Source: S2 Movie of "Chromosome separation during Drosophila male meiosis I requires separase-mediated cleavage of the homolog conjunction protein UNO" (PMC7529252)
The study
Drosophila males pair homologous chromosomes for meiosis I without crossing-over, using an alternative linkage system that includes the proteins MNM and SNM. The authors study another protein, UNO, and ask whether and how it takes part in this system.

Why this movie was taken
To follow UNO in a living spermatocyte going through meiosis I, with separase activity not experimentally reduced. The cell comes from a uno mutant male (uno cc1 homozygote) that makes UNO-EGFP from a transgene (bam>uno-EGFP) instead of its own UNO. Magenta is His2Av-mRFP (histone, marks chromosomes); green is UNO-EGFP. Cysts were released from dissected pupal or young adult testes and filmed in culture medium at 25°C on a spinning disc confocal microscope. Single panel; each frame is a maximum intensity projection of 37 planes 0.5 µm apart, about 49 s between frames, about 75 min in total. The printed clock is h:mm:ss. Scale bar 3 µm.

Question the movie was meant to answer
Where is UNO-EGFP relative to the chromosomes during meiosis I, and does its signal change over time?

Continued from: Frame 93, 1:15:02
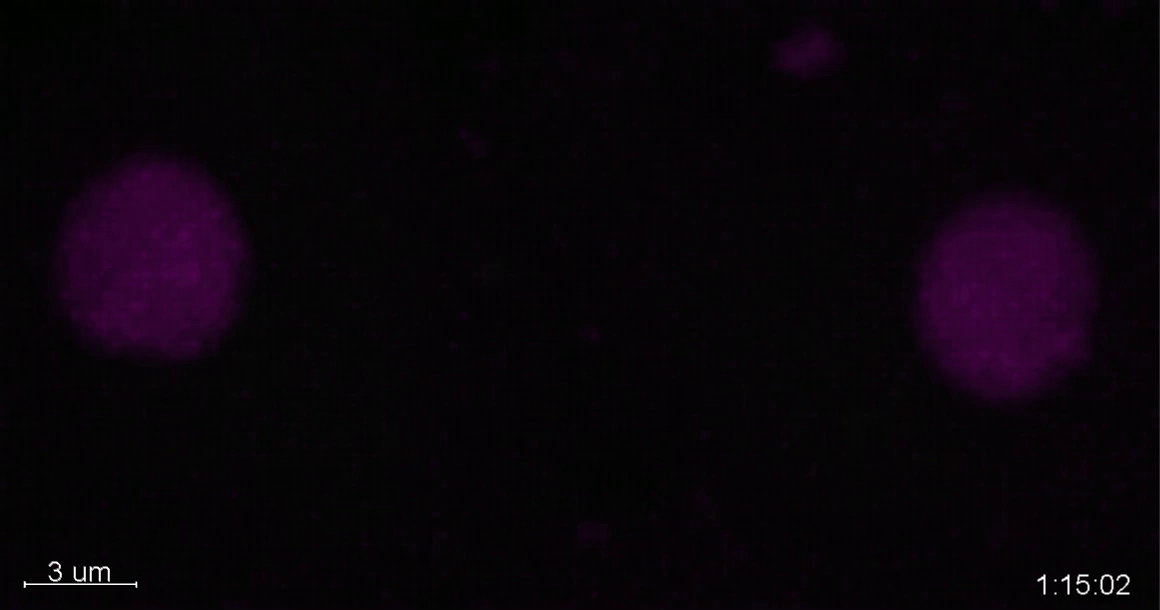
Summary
In this spermatocyte, linkage proteins rather than crossovers presumably hold homologs together until anaphase I. At 0:00:00, the late-prophase nucleus holds three diffuse chromatin territories, and UNO forms one body beside the smallest, presumed X-Y. From 0:03:16 to 0:05:43 free His2Av leaves the nucleus as bivalents condense, while UNO stays concentrated. Through prometaphase the bivalents move, turn and stretch, probably as unlabelled spindle fibres bi-orient them; X-Y makes an excursion near 0:16:19 and returns. By 0:22:50 X-Y and UNO lie between two parallel, stretched autosomal bivalents. One autosomal pair has parted by 0:25:17 and the other by 0:26:06, when UNO first clearly dims. UNO splits into two equal remnants by 0:26:55, falls to about a tenth at 0:27:44, and its last traces fade by 0:30:11. Chromatin decondenses into two nuclei (0:30:11–0:36:42), a furrow cuts in (clear from about 0:38:20), and the nuclei enlarge in interkinesis until 1:15:02, gaining histone. This fits a linker removed when separase normally acts.

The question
UNO-EGFP is concentrated in one focus on the small, presumed X-Y chromatin. Specks about a hundredth as bright, visible only when amplified, lie in one autosomal bivalent (0:00:00–0:10:36) and on a small unit, perhaps the fourth chromosomes (0:12:14–0:18:45); this agrees with the weak autosomal dots known for these proteins (PMC9767379). The main focus tightens slightly and persists through alignment. At anaphase I it dims (0:26:06), splits into remnants that move apart (0:26:55) and almost vanishes (0:27:44), while His2Av stays bright. It does not visibly return by 1:15:02. The movie clearly answers when and how the focus changes. Location is only partly answered, because chromosomes are not individually marked and projection can mimic contact. A companion movie with separase depleted keeps its UNO focus, which argues against bleaching and for separase; whether UNO is cut or merely dispersed cannot be seen here.

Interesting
1. One autosomal pair parts before the X-Y focus visibly dims (0:25:17 versus 0:26:06). Autosomes carry far less UNO, so their links may be cleared sooner; incomplete rescue is an alternative. The order is clear here; its generality is uncertain. Compare separation times in wild-type and rescued cells with X, Y and autosomes marked.

2. UNO's body stays compact as free histone escapes (0:03:16–0:05:43). It may be anchored to rDNA or self-assembled. Retention is clear; its cause is a guess, though in earlier-stage spermatocytes bleached nucleolar UNO recovers only slowly and partly (PMC9767379), which fits a stable assembly. Test with bleaching of the focus during prometaphase, and with snm or mnm mutants.

3. UNO does not visibly re-form in the growing nuclei, although they nearly double their summed His2Av between 0:46:29 and 1:15:02. Remaining UNO may be too scarce, or its binding partners gone, which would suit meiosis II, where no homologs need linking. The absence of a focus is clear, but dilution could hide diffuse UNO. Test by quantifying total EGFP in full stacks and imaging SNM and MNM together.

